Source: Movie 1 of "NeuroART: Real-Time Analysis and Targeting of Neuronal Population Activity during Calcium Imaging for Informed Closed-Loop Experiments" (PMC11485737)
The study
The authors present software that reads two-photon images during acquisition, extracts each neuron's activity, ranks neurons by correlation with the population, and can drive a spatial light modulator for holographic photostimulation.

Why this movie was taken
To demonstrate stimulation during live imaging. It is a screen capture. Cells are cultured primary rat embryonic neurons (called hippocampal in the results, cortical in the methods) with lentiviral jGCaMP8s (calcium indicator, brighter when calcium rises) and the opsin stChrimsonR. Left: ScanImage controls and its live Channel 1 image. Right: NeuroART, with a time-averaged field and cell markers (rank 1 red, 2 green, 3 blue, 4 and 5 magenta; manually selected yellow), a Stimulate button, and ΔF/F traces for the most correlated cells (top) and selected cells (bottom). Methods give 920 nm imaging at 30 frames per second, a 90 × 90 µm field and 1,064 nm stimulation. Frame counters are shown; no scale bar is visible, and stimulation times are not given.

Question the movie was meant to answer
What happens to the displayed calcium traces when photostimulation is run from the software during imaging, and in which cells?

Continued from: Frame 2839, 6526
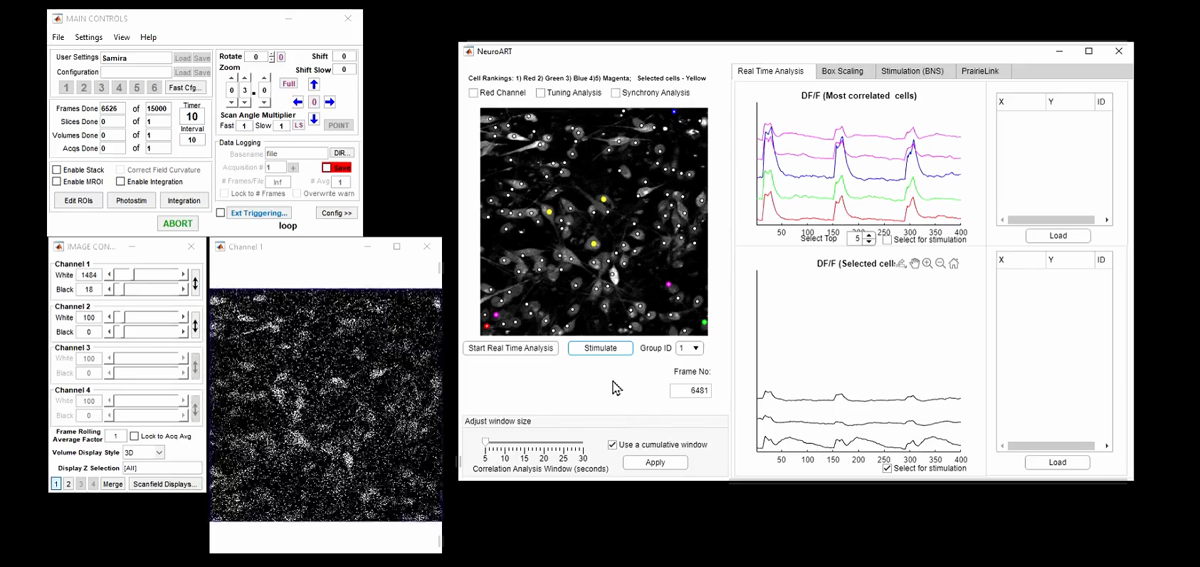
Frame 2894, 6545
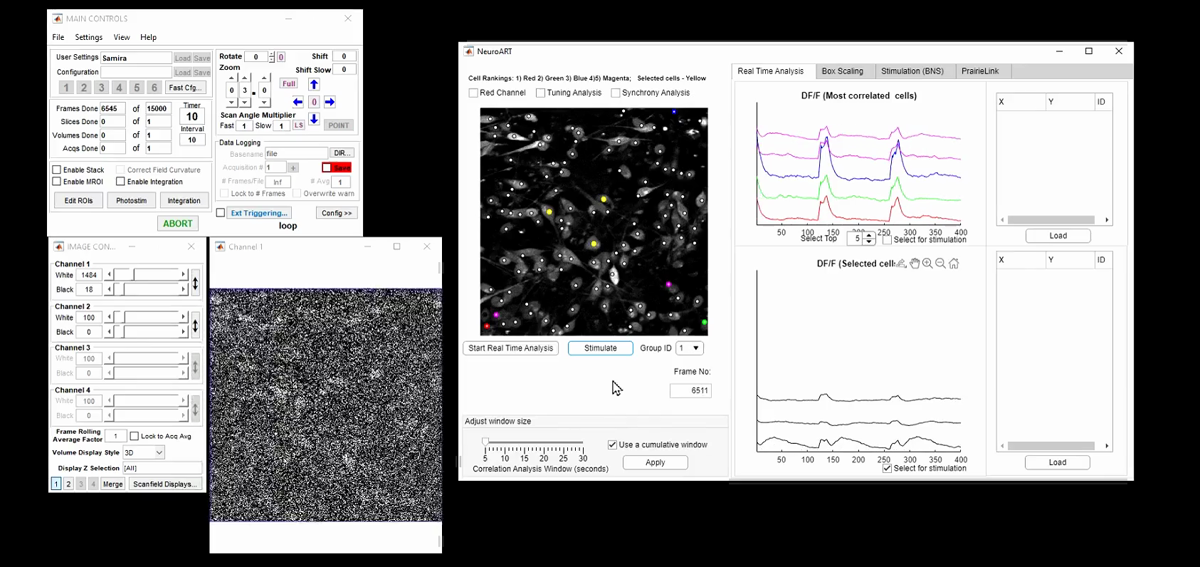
A sixth light exposure has begun, and this time its start is caught. At 6529 the gaps are dark and many somata are still visible; by 6533 signal fills the gaps too. At 6535 the flood starts abruptly partway through the raster scan, below a dark strip, so light was off and then on within a single frame. Calcium binding to jGCaMP8s could not switch the whole culture along a straight scan line, so this confirms that the uniform signal is mostly a light artifact. It also suggests pulsed delivery, which would let stChrimsonR close and the neurons repolarize between pulses.

The left target is visible through the flood, but it was already bright before the light. The other two targets don't stand out, and analysis stops at 6511, so their response can't be judged yet. In earlier cycles calcium built up mainly after the flood ended, so the lack of a new rise here is expected.

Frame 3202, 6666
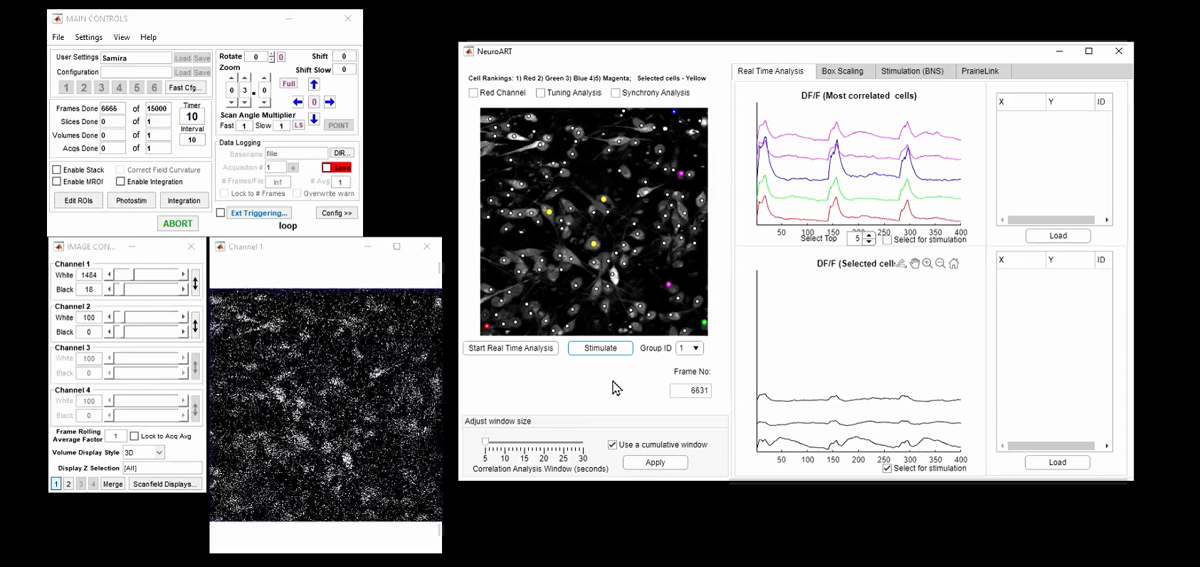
The culture completes a sixth light-driven calcium cycle, the widest so far, with 81 of 113 sampled positions above 1.5 times rest. By 6567 the flood has ended, and many somata and some processes stand out against dark gaps. Light artifact alone can't explain this cell-confined signal, so it reports calcium bound to jGCaMP8s. It peaks about 30 frames after the flood ends, then dims gradually through 6608 and 6646 but hasn't cleared at 6666, as expected when pumps and exchangers remove calcium after firing.

The lower target shows the sequence clearly: it is at or just below rest for about 10 frames after the light, then doubles over the next 15 or so. Such a delay is too long for jGCaMP8s following spikes during the light, so later network firing or store release probably supplies the calcium.

A newly ranked cell near the field's edge, not a target, shows a slow hump after the sharp peaks. The left target stays more than doubled, which its nearly flat trace doesn't show, and the upper target rises little. Recruitment through synapses or stray light therefore remains as plausible as selective drive.

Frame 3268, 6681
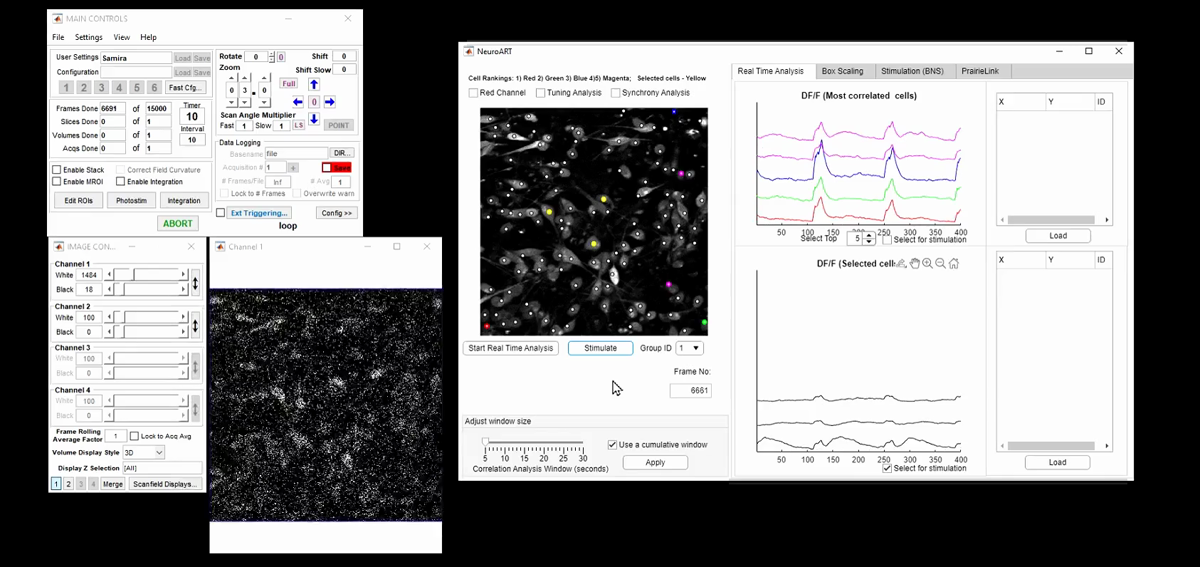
The culture has now received a seventh light exposure, about 140 frames after the sixth. Signal fills the gaps between cells from 6670 to 6683 and is gone by 6687. At 6673 the bottom of the scan is dark and the flood looks weaker than at 6670, which supports pulsed light that could let stChrimsonR close between pulses.

By 6687 most somata look dimmer than at 6666, before the light, and more reappear by 6691 (the on-screen count). Excited neurons should not lose calcium together during stimulation, so the detector was probably briefly less sensitive after the flood. Unresponsive cells lose only about a tenth of their signal at this phase, so reduced sensitivity explains part of the dip but could not hide a doubling in the lower target, which is again near or below rest here.

All traces turn up near 6653, more in ranked non-targets than in the three selected neurons, but this is still mainly artifact; any evoked calcium response must be judged later.

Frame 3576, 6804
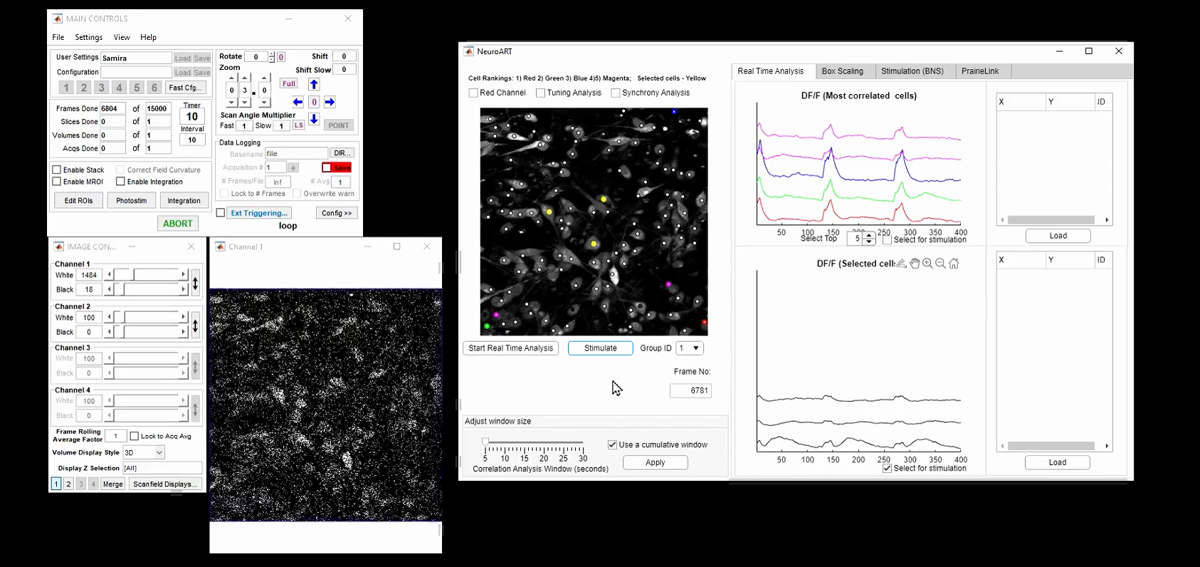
The culture completes its seventh light-driven calcium cycle. Many somata and some processes are bright by 6711 and 6728 while the gaps stay dark, then fade progressively from 6748 to 6804. Detector recovery could exaggerate the earliest brightening but not the later fade, which fits calcium leaving the cytosol and unbinding from jGCaMP8s. The persistently bright soma fades less than its neighbours, consistent with high resting signal.

The lowest selected neuron again makes a slow hump, cresting roughly 50 frames after the shared peak begins, and in the live image the lower target doubles and falls on the same schedule. The middle and uppermost traces show little more than the shared peak, but for different reasons: the left target is still more than twice as bright as before stimulation, whereas the upper one has hardly changed. A detector-wide effect cannot produce three such different courses. The hump's timing suggests continued firing, synaptic recruitment or slow calcium release, and its steady size argues against opsin desensitization.

Ranks 1 and 2 now sit in opposite lower corners and show mainly the sharp peak, so shared light artifact probably still drives the ranking.

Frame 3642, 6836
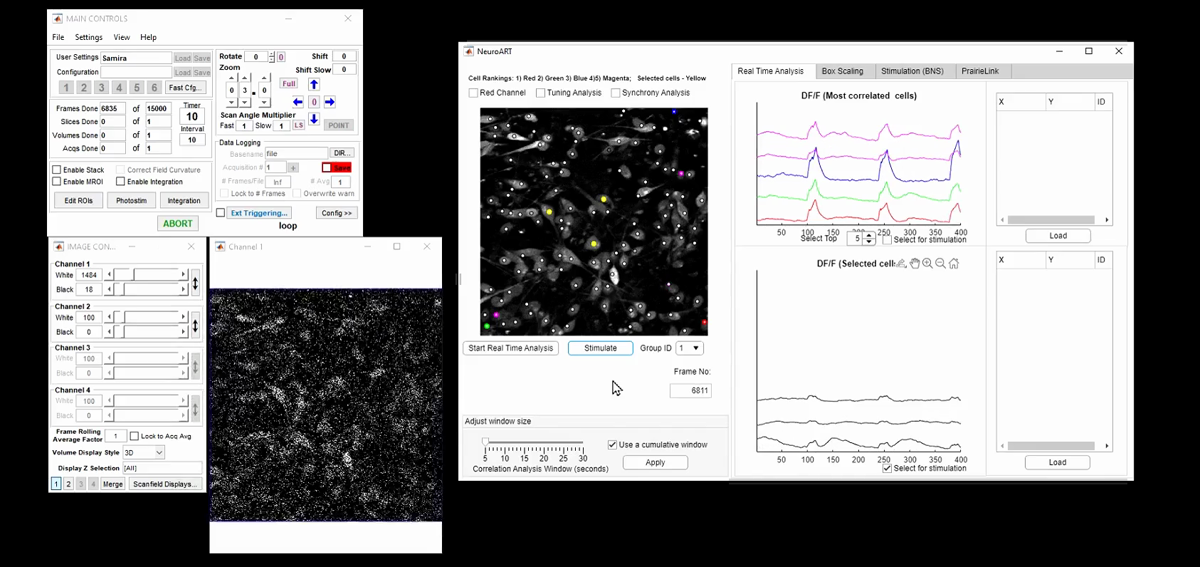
The culture is receiving an eighth light exposure, again on the 140-frame rhythm, and a gap in the light briefly exposes the neurons partway through. Signal fills the spaces between cells at 6810 and 6817. At 6819 the light drops out for nearly half of one raster scan and returns below a straight edge, so it is delivered in pulses with pauses of tens of milliseconds or less.

Within that pause, the mid-field somata, including the persistently bright one, look no brighter than at 6804. Large calcium gains had therefore probably not built up in them yet, although reduced detector sensitivity could hide a rise. By 6836 the flood is gone, and many somata and some processes stand out against dark gaps, as early in previous responses.

The rank 3 cell, not a target, rises steeply at the trace's end, while the three selected neurons barely lift. With analysis at 6811, this is still mostly artifact. The trace onset near 6791 supports a counter offset of about 20 frames.

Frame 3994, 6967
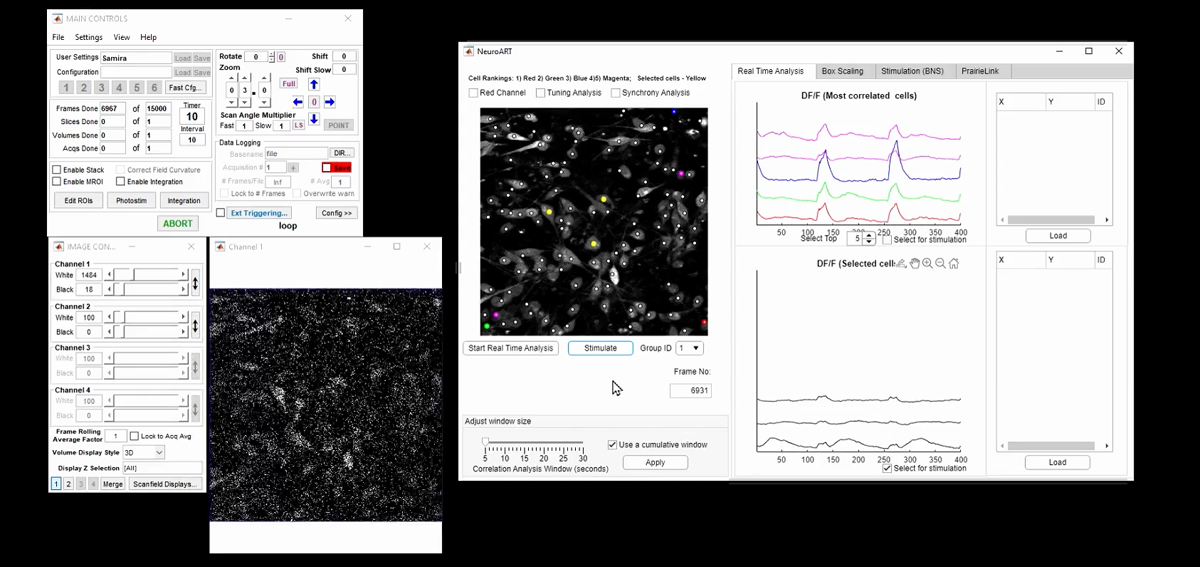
The culture completes its eighth light-driven calcium cycle and then receives a ninth exposure. Many somata and some processes brighten together from 6836 to 6855, remain bright at 6879, then fade unevenly from 6899. This fits calcium clearance outlasting the light, with recovery differing between cells.

Two of the three targets show this difference. The lower target doubles after the light and falls most of the way back before the next, in step with the lowest selected trace, whose slow hump again crests about 50 frames after the shared peak begins. The left target stays distinct from its neighbours through 6944 and at 6967; it is more than twice as bright as before stimulation and hardly cycles, so its calcium is probably held high rather than refilled at each exposure. Both targets therefore respond, but bright non-targets still leave direct drive, synaptic recruitment and stray light unresolved.

The ninth flood fills the live image from about 6947 to 6964. The dimming at 6967 follows it directly, so it is not calcium clearance alone; analysis stops at 6931, before this response can be read from the traces.

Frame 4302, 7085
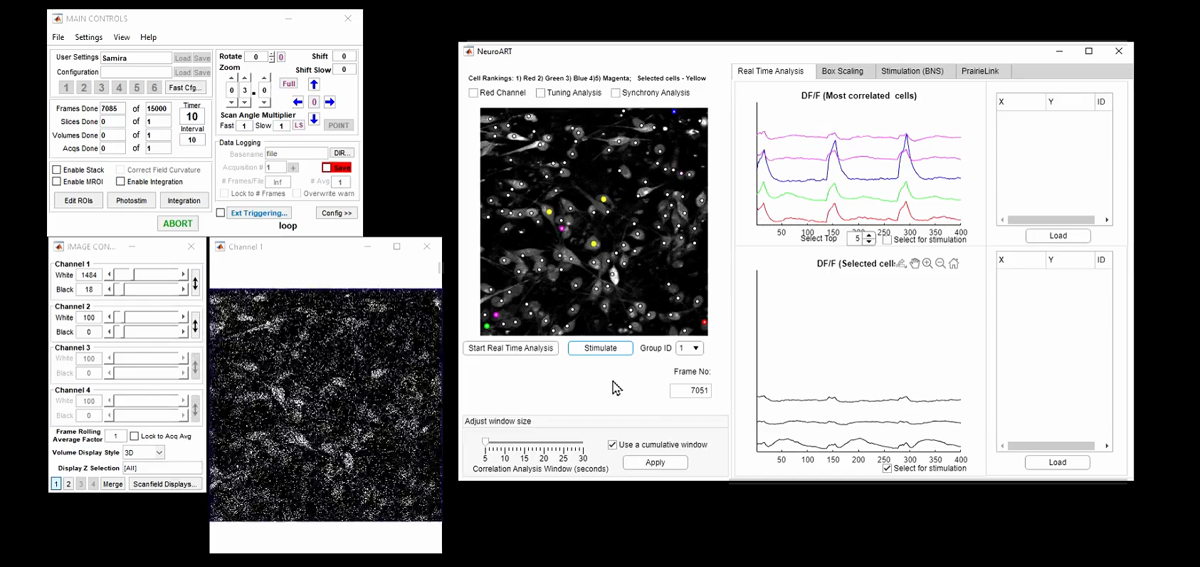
The culture completes a ninth light-driven calcium cycle. The traces place the shared peak near 6931 to 6955, so the dim field at 6967 came just after an exposure, when reduced detector sensitivity could mask calcium. Many somata and some processes are then bright at 6985 and 7006, and they fade gradually from 7025 to 7085. On the 140-frame rhythm, the next light isn't due in the live image until about 7090, so this fade is free of a new flood and fits calcium removal after firing.

The lower target doubles and has nearly returned to rest by 7085, matching the slow hump in the lowest selected trace, so its response is reproducible. The left target is still distinct at 7085, at more than twice its pre-stimulation signal, and has not fallen like its neighbours; its calcium removal may be failing to keep up, or it may be firing continuously. A non-target soma just beside it now enters ranks 4 and 5, and it too brightens and then fades. It may be synaptically coupled or lit by the spot's halo, but distant somata brighten as well, so proximity alone doesn't explain the response.

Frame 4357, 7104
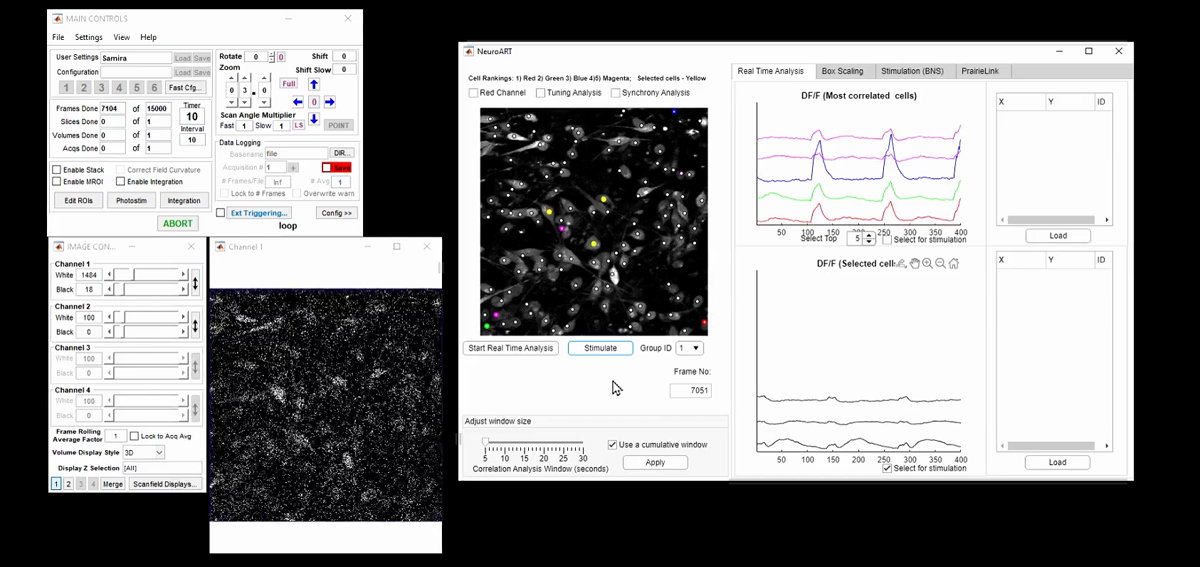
The culture has now received a tenth light exposure, close to the predicted frame 7090. Signal fills the spaces between cells from 7088 and is gone by 7104. Dark lower strips at 7091 and 7102 again indicate pulsed light, with gaps in which stChrimsonR could begin to close.

The left target stands out through much of the flood. At 7104, while most neurons look dim, it remains one of the brightest somata, along with the persistently bright non-target, and the upper target is also visible. This is not a new, direct response: the left target is about 2.4 times its pre-stimulation signal both before and just after this light, so it is carrying sustained calcium from earlier exposures. The lower target isn't distinct yet, as expected from earlier cycles in which its calcium rose only some 10 to 30 frames after the flood. Neither target therefore shows calcium locked to the light itself.

The ranked, non-target traces turn up at their newest end, still mostly artifact; the selected traces haven't refreshed, so targets and non-targets can't yet be compared.

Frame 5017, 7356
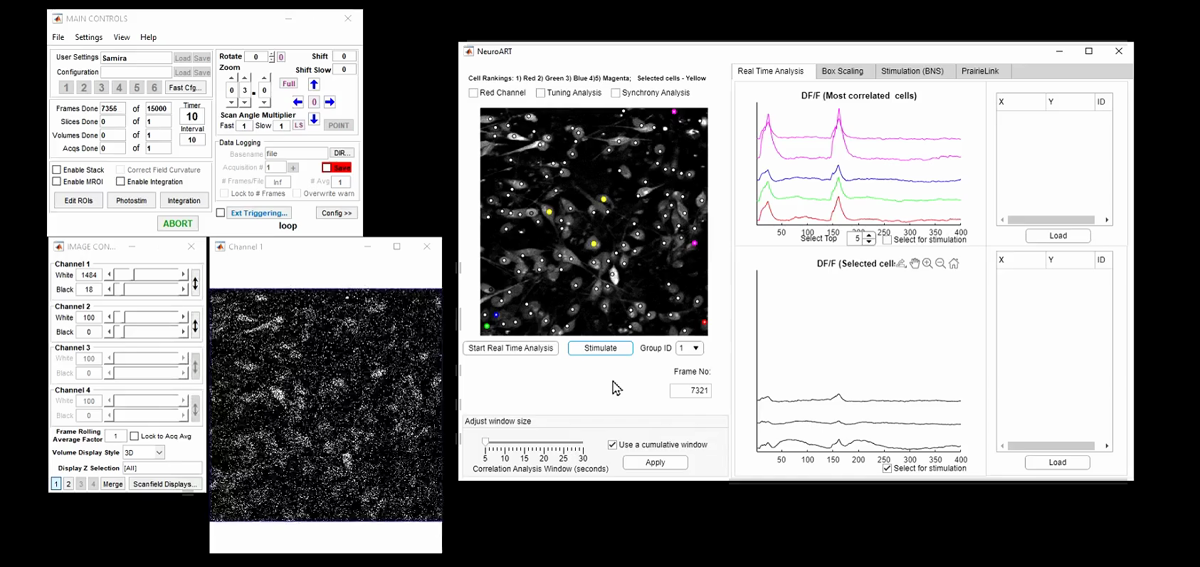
The culture has recovered only partly from the tenth exposure and is now resting, because the expected eleventh never came; the iterations setting of 10 accounts for the stop. The newest traces, analysed to 7321, show shared peaks near 6941 and 7081 but none around 7221, so the recurring calcium rises depended on the light rather than on a self-sustaining network rhythm.

After the last pulse, many somata and some processes are bright at 7145, still elevated at 7187, and much dimmer by 7232. Responding cells lose about half of their excess signal in roughly 100 frames, which with no later flood best fits calcium removal by pumps and exchangers. The lower target makes one last hump in the lowest trace, cresting about 50 to 60 frames after its peak begins, and is near rest by about 7230.

The left target doesn't follow: it remains more than twice as bright as before stimulation, although the middle trace lies flat, so flat ΔF/F here doesn't prove resting calcium. A non-target soma close beside it also stays well above its starting level. Failing clearance, continuous firing or light injury could hold calcium high; recruitment through synapses or stray light remains unresolved.

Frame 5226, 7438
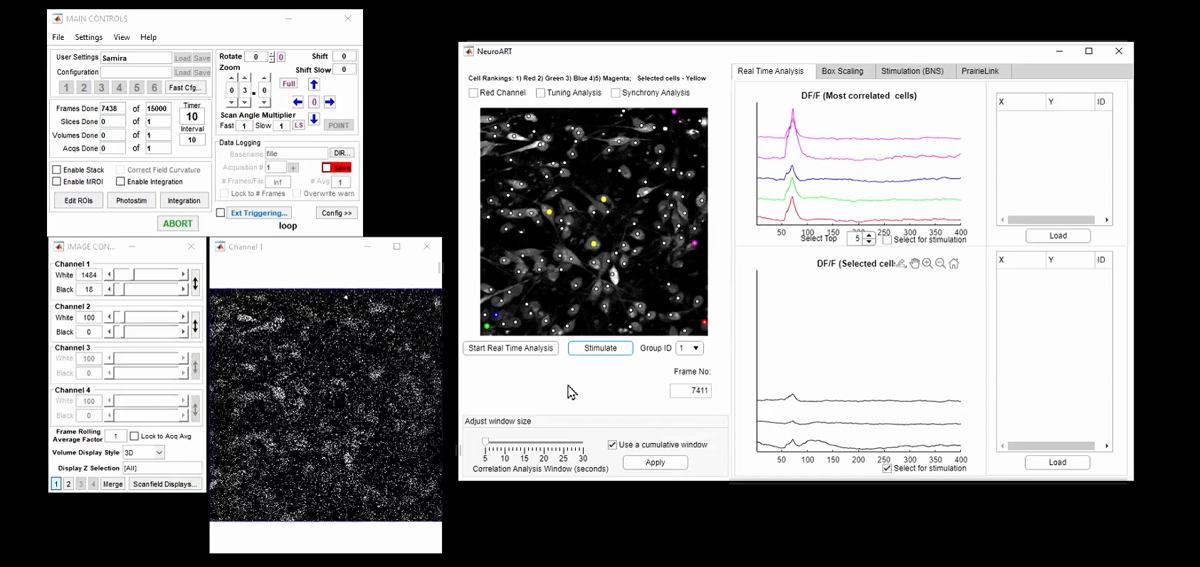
The network stays quiet and shows no synchronous afterdischarge once the light has stopped. With analysis now at 7411, the tenth peak, near 7081, is still the last. A second slot, around 7361, has also passed without an exposure, and all eight displayed cells stay nearly flat with no spike-like transients. The lowest selected neuron's slow hump has no successor.

Recovery is uneven, though. The spindle-shaped cell, which doubled during stimulation, has fallen to about 1.2 times its starting signal, and the lower target is close to rest, as expected when pumps and exchangers restore calcium. The left target is still about twice as bright as before the first light, and of the 81 positions that responded strongly to the sixth exposure, 21 remain above 1.5 times rest. Positions that never responded have drifted up only slightly, so a change in focus or detector alone doesn't account for the left target. Its calcium has probably stayed high, while the persistently bright non-target was already bright before stimulation and probably holds abundant indicator.

The ranks no longer reshuffle even though the cells are quiet. The cumulative window is ticked, so correlations probably still carry the earlier shared light peaks and say little about present synaptic coupling.

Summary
These cultured rat neurons report calcium through jGCaMP8s. Light-opened stChrimsonR should depolarize them, so that spikes admit calcium, which pumps and exchangers then remove. Before stimulation the targets were quiet; three unselected somata made isolated, slow calcium rises lasting seconds (about 5486, 5526 and 5606). After Stimulate was pressed near 5825, light flooded the live field ten times, from 5836 to about 7102 and about 140 frames apart, matching an iterations setting of 10. The flood fills cell-free gaps and switches along scan lines (6535, 6819), so it is mostly artifact. Calcium rose after it: for about 10 frames somata were near or below their pre-flood level, then many doubled over the next 10 to 40 frames and faded over roughly 100. Unresponsive cells dipped only about a tenth after each flood, so detector recovery can't explain the delay. Responding positions, above 1.5 times rest, grew from 46 of 113 after the first light to about 80 by the sixth. After the tenth most cells recovered, but not all. Durations in seconds are uncertain, because 140 frames fits the 8 s setting only at about 17 frames per second.

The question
The movie answers this partly. All eight displayed cells jumped together at each exposure, mostly from stray light, and the jumps stopped when the light stopped (7438). Beneath that, the three targets behaved differently in the live image. The lower target, whose signal matches the lowest trace, doubled after every exposure and fell most of the way back each time, with no decline over ten. The left target, probably the middle trace, doubled after the first light and was still about twice as bright at 7438; its trace went flat anyway, probably because the ΔF/F baseline followed the raised signal. The upper target, probably the uppermost trace, showed little beyond artifact. Many non-targets across the field responded just as strongly, so stimulation raised calcium in a broad population, and the movie doesn't show selective or direct drive. Delivered spots aren't visible.

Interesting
1. Many non-targets responded, and more joined over the first exposures. Strengthening network drive could recruit them, or stray light could open their opsin. I'm confident of the spread and the growth, not the cause. Block glutamate receptors, move the spot off cells, and include opsin-negative cultures.

2. Calcium rose after the light, not with it, most clearly in the lower target. In other work jGCaMP8 indicators rise in well under 100 ms (PMC10060165), so the delay is probably cellular: recurrent firing, transmitter build-up, store release or a glial contribution. I'm confident of the delay, though the flood hides the earliest onset. Record voltage, then compare tetrodotoxin, synaptic blockers and store depletion.

3. The left target kept about twice its resting signal for more than 300 frames after the last light, while the lower target recovered. Sustained firing, overloaded clearance or light injury could explain it. I'm confident the brightening lasted, but not that it is all calcium. Follow it for minutes with a calcium-insensitive reference, a viability dye and lower light power.

